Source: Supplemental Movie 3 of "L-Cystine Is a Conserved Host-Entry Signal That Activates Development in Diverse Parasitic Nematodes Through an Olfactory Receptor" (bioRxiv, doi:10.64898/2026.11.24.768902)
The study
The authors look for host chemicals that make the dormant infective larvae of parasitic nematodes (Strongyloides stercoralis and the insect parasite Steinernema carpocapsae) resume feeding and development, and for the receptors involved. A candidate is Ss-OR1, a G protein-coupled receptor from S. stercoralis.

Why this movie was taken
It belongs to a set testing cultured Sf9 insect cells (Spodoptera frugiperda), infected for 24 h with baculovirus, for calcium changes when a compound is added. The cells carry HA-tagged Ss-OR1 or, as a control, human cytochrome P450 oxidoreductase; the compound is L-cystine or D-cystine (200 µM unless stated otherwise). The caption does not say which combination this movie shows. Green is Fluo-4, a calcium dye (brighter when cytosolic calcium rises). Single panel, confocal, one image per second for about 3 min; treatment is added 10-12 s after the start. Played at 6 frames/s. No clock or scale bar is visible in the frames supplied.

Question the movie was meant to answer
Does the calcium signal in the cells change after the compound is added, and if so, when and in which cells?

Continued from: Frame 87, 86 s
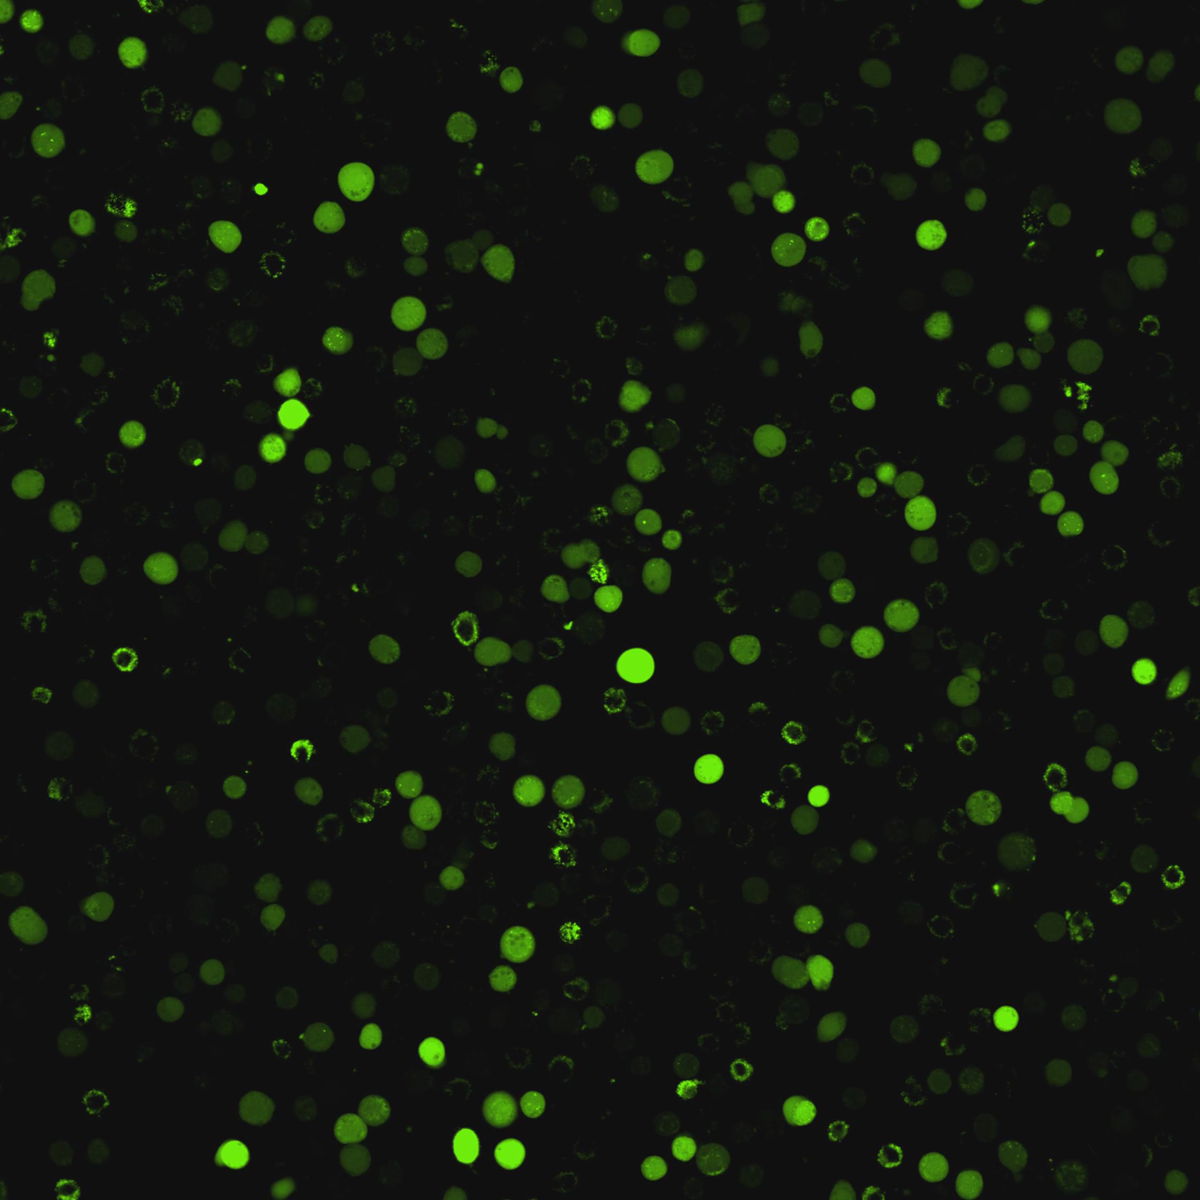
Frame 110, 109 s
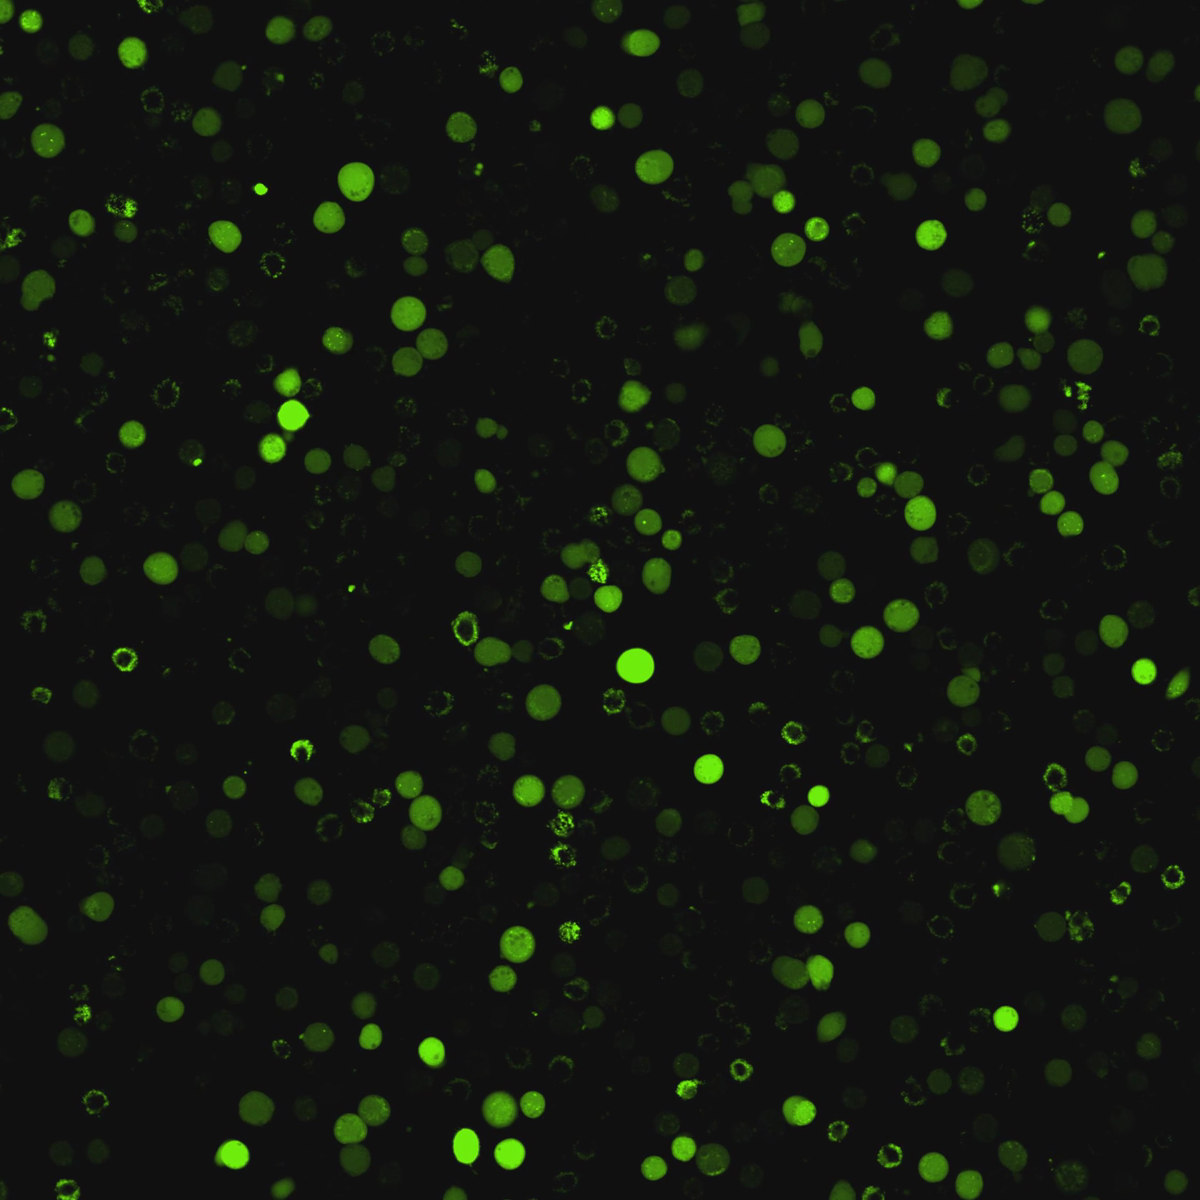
Individual Sf9 cells keep switching to higher calcium at different times, while most of the population holds its resting level 97-99 s after the stated addition time. The steepest case, near the top of the field, rises more than fourfold within about 5 s at 103-107 s. A cell in the lower right, which had dimmed to about half its starting signal by 86 s, recovers from about 94 s and overshoots to more than three times that low point by 109 s. Another, touching a steady neighbour left of centre, also brightens in place. Unchanged positions and stable neighbours favour a cytosolic calcium rise over refocusing.

Not every rise lasts. A cell right of centre that began brightening at about 58 s peaks near 80 s and falls by roughly half by 109 s, so its pumps can clear the load. Rise and fall, and repeated rises in the same cell, look more like spontaneous calcium release or bursts of entry than a membrane that has simply failed. The rises that stay up suggest continuing entry, either store-operated after release or through membranes weakened by infection. Uneven receptor expression could stagger responses too, but onsets are still no more frequent than before addition.

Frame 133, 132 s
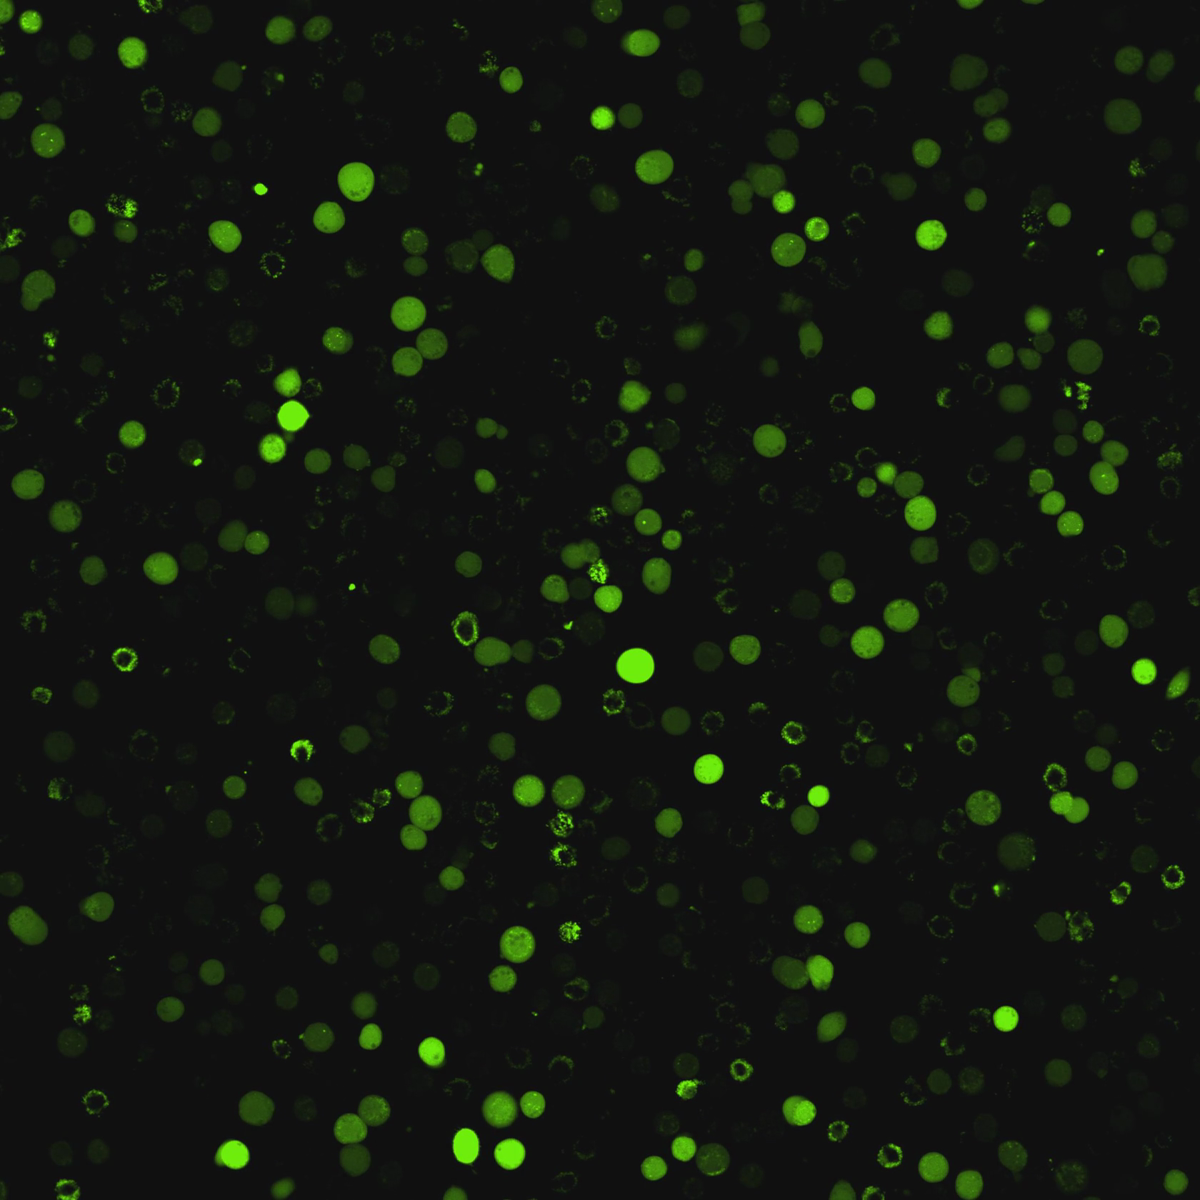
More Sf9 cells step up to higher calcium, one at a time, while most hold their own levels 120-122 s after the stated addition time. The clearest is a cell below and left of centre, touching two brighter neighbours: its diffuse Fluo-4 rises from about 113 s and has more than doubled by 132 s, while both neighbours remain steady. A second, isolated cell just below centre climbs from about 110 s to nearly four times its level. Focus drift is therefore unlikely for these two, and in these cases calcium is not passing visibly from cell to cell.

Other raised cells come back down. One in the lower left, brightest at about 110 s, loses a third of its signal by 132 s, in the second of two rises and falls; another, at the lower right, peaks near 110 s and drops by more than half. So pumping can overtake entry in some cells, while in others entry or leak still wins. New onsets come at the same pace as earlier, including before addition, which fits sporadic spontaneous release or infection-related leak better than a growing response to the compound. Weak receptor signalling in a minority cannot be excluded, but a strong shared response has not appeared.

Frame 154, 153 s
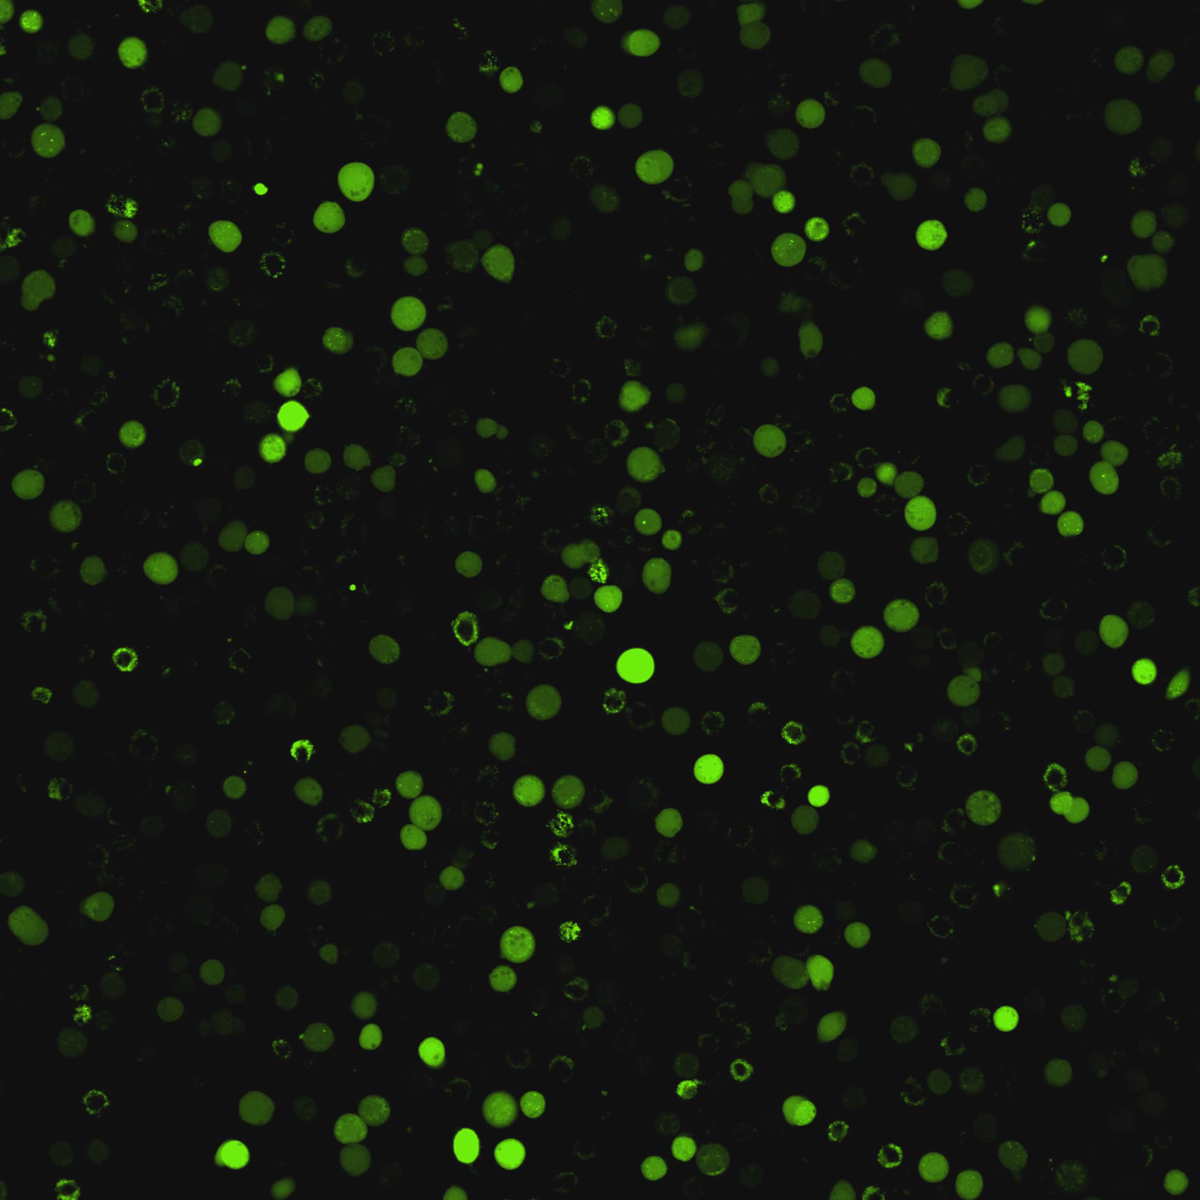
Most Sf9 cells still hold their own calcium levels 141-143 s after the stated addition time, but individual cells are changing in both directions. A moderate, diffusely stained cell just above the central cluster, steady until about 145 s, loses roughly three quarters of its Fluo-4 in 8 s while its touching neighbour stays steady. The even stain drains and leaves a granular patch beside the dark centre. Pumping should return a cell to its resting level, not far below it, so cytosolic dye escaping through a ruptured membrane is the likeliest cause; the organelle-trapped dye stays behind. That remnant resembles the ring-stained cells, which may have reached their state in the same way.

Other cells rise. One left of centre that was already raised steps up again at about 148 s, another nearby climbs steadily, and a nearly dark cell in the lower left gains faint, diffuse stain from about 151 s. A small cell in the upper left brightens from 130 s and is already fading by 153 s. These scattered, unsynchronized events do not build into a shared response to the compound.

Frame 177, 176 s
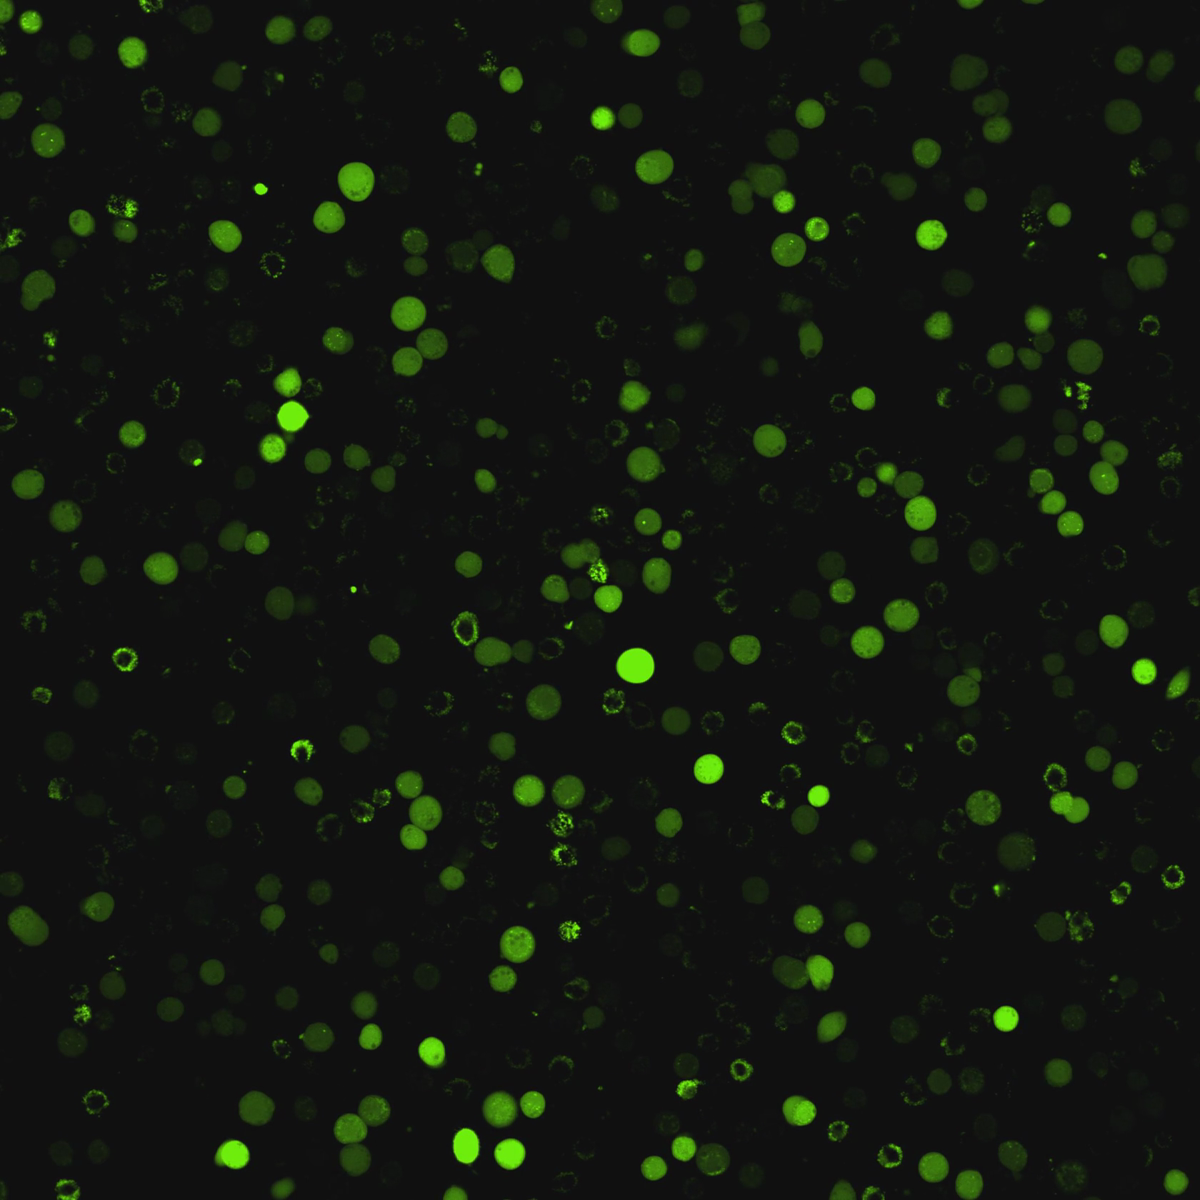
New calcium rises become rarer in the Sf9 population by 164-166 s after the stated addition time, and losses now match or exceed gains. Most cells keep their own levels apart from a gradual common fading to about 85-90% of their starting signal, probably bleaching or slow loss of dye. A nearly dark cell in the lower left brightens to a moderate level by about 165 s, and one within the central cluster gains faint, diffuse stain. The cell that was draining above the central cluster at 153 s loses the rest of its diffuse dye and keeps a granular crescent, which strengthens the case for rupture there. Another, at the right beside a steady brighter neighbour, falls by more than half, but it has risen and faded before, so calcium clearance can explain it.

Two processes therefore seem mixed in this culture: reversible calcium rises, and outright loss of dye. Neither shows a shared onset, so they look more like turnover and spontaneous activity than a receptor-driven response. Slow mixing is now a poor explanation. A control cell, a receptor insensitive to this cystine form, or weak Gq coupling would all fit, and this recording includes no positive stimulus.

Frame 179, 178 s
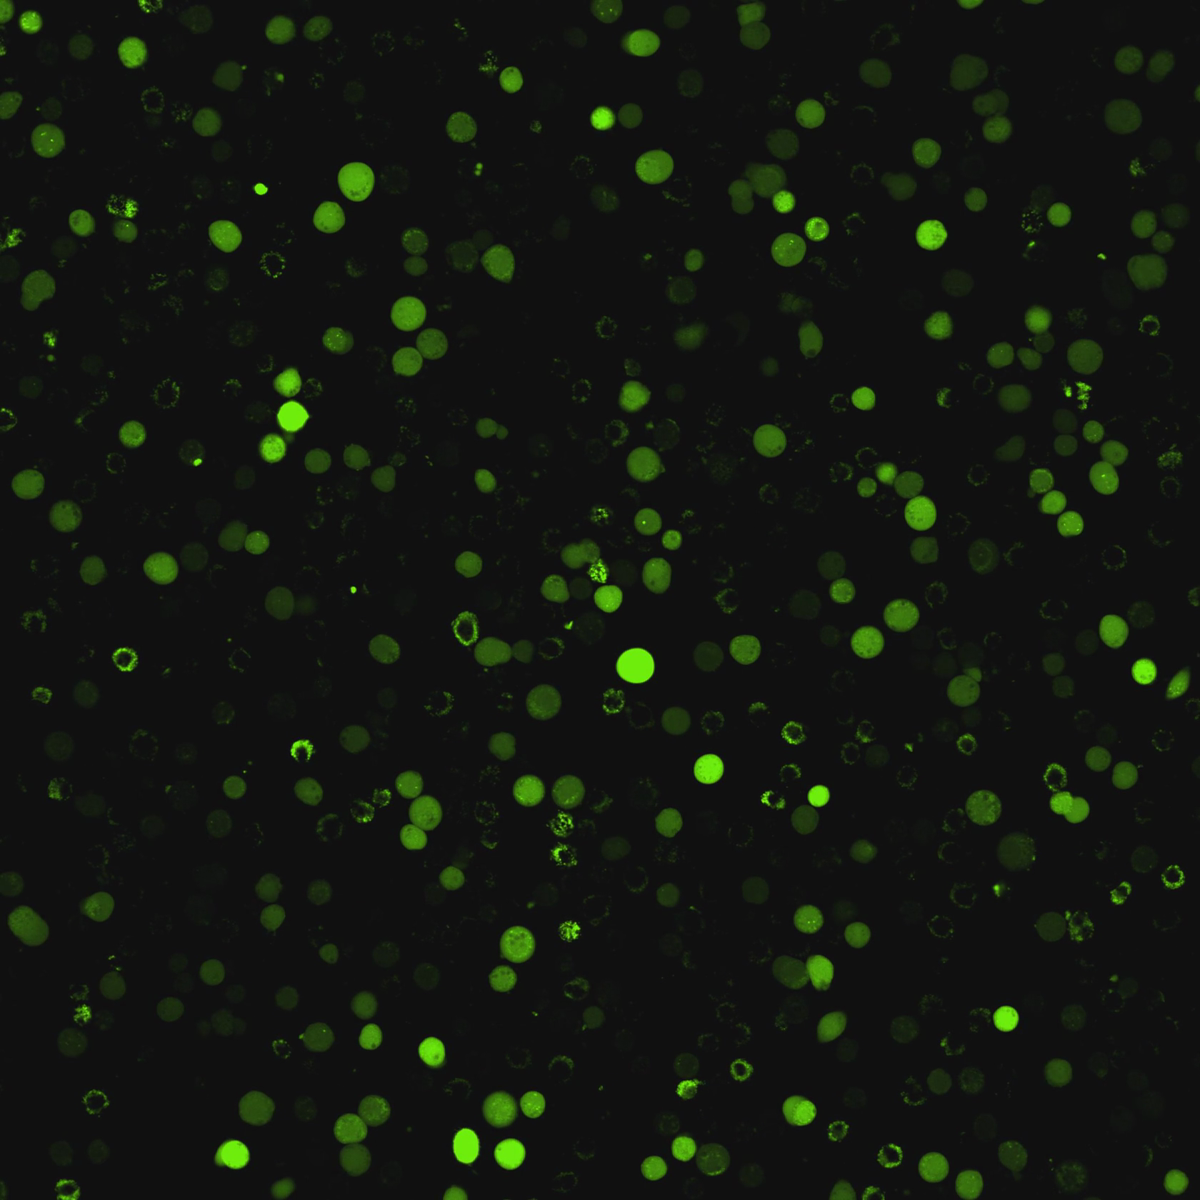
The Sf9 cells hold their calcium levels through the last two seconds, 166-168 s after the stated addition time. The dim, moderate and bright cells each keep their own Fluo-4 level within frame-to-frame flicker, and the granular, ring-stained cells keep their pattern. So brief an interval adds no new evidence about signalling.

Across the movie, then, most cells show no clear calcium rise after the compound. A scattered minority rises throughout, beginning before the stated addition and continuing at a similar pace until about 150 s, mostly one cell at a time and without a shared peak. Some of these rises reverse or repeat, and a few other cells lose their diffuse dye. Because the same events occur before the compound arrives, they probably reflect spontaneous calcium release and infection-related leak; a small receptor contribution cannot be excluded. The pattern argues against strong, widespread Gq-driven release, but cannot identify the protein or cystine form. That needs the matched control and a stimulus known to release calcium in these cells.

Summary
These infected Sf9 cells keep cytosolic calcium low by pumping it out or into the ER. A foreign receptor coupled to Gq would release ER calcium through IP3 and brighten Fluo-4; whether Ss-OR1 does so is what the experiment tests. Before addition, the cells range from dim to saturated, and some hold dye in granular organelle-like rings. A few already rise or fade spontaneously in the first 11 s. At 15-18 s all cells shift slightly and dim by about 6%, probably as the liquid arrives. No shared rise follows. Scattered cells step up one at a time, about four or five per 10 s, the same pace as before addition, slowing after about 150 s. By the end roughly forty of about 450 measured cells stand more than 1.5 times above their own baseline, allowing for a common fading of 10-15%. Some rises hold, others reverse or repeat. At least a dozen cells lose more than half their signal. Spontaneous release and infection-related leak probably explain most of this.

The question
The calcium signal does not change across the population after addition: about 70% of measured cells end within a quarter of their own baseline once the common fading is allowed for. It does rise in a scattered minority, but these rises start before the compound (0-11 s) and do not become more frequent afterwards, so the movie gives no evidence that the compound causes them. The 10-15 s baseline is short, so a small effect could be missed. In two companion recordings of the set (Supplemental Movies 2 and 4), most cells rise together from about 21-22 s, peaking near 36 s in Movie 4 and levelling off after about 65-80 s in Movie 2; Movie 1 stays as flat as this one. Cultures in the set can therefore respond strongly, and this one does not. Neither the protein nor the cystine form can be inferred from that alone.

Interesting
1. Calcium rises begin within seconds in single cells, and some reverse or repeat: one lower-left cell peaks near 24 s and again near 110 s, while others stay raised beside steady neighbours, as at 132 s. Reversal argues against simple membrane failure in those cells. I am sure of the pattern, unsure of the source. Removing external calcium, blocking phospholipase C and recording several minutes of baseline would separate release from leak.

2. One cell above the central cluster, steady for 145 s, drains its diffuse dye within about 12 s with no bright phase beforehand and keeps a granular crescent. Rupture is the likeliest cause, since its signal falls far below rest; confidence is moderate. Propidium iodide and a calcium-insensitive dye would test it.

3. Ring-stained cells keep their granular pattern almost throughout. The draining cell suggests that some are what remains after cytosolic dye escapes, with dye trapped in organelles around the nucleus; this is an inference from one clear case and a similar upper-left cell in the first 11 s. Organelle dyes, a viral marker and uninfected cells would help.

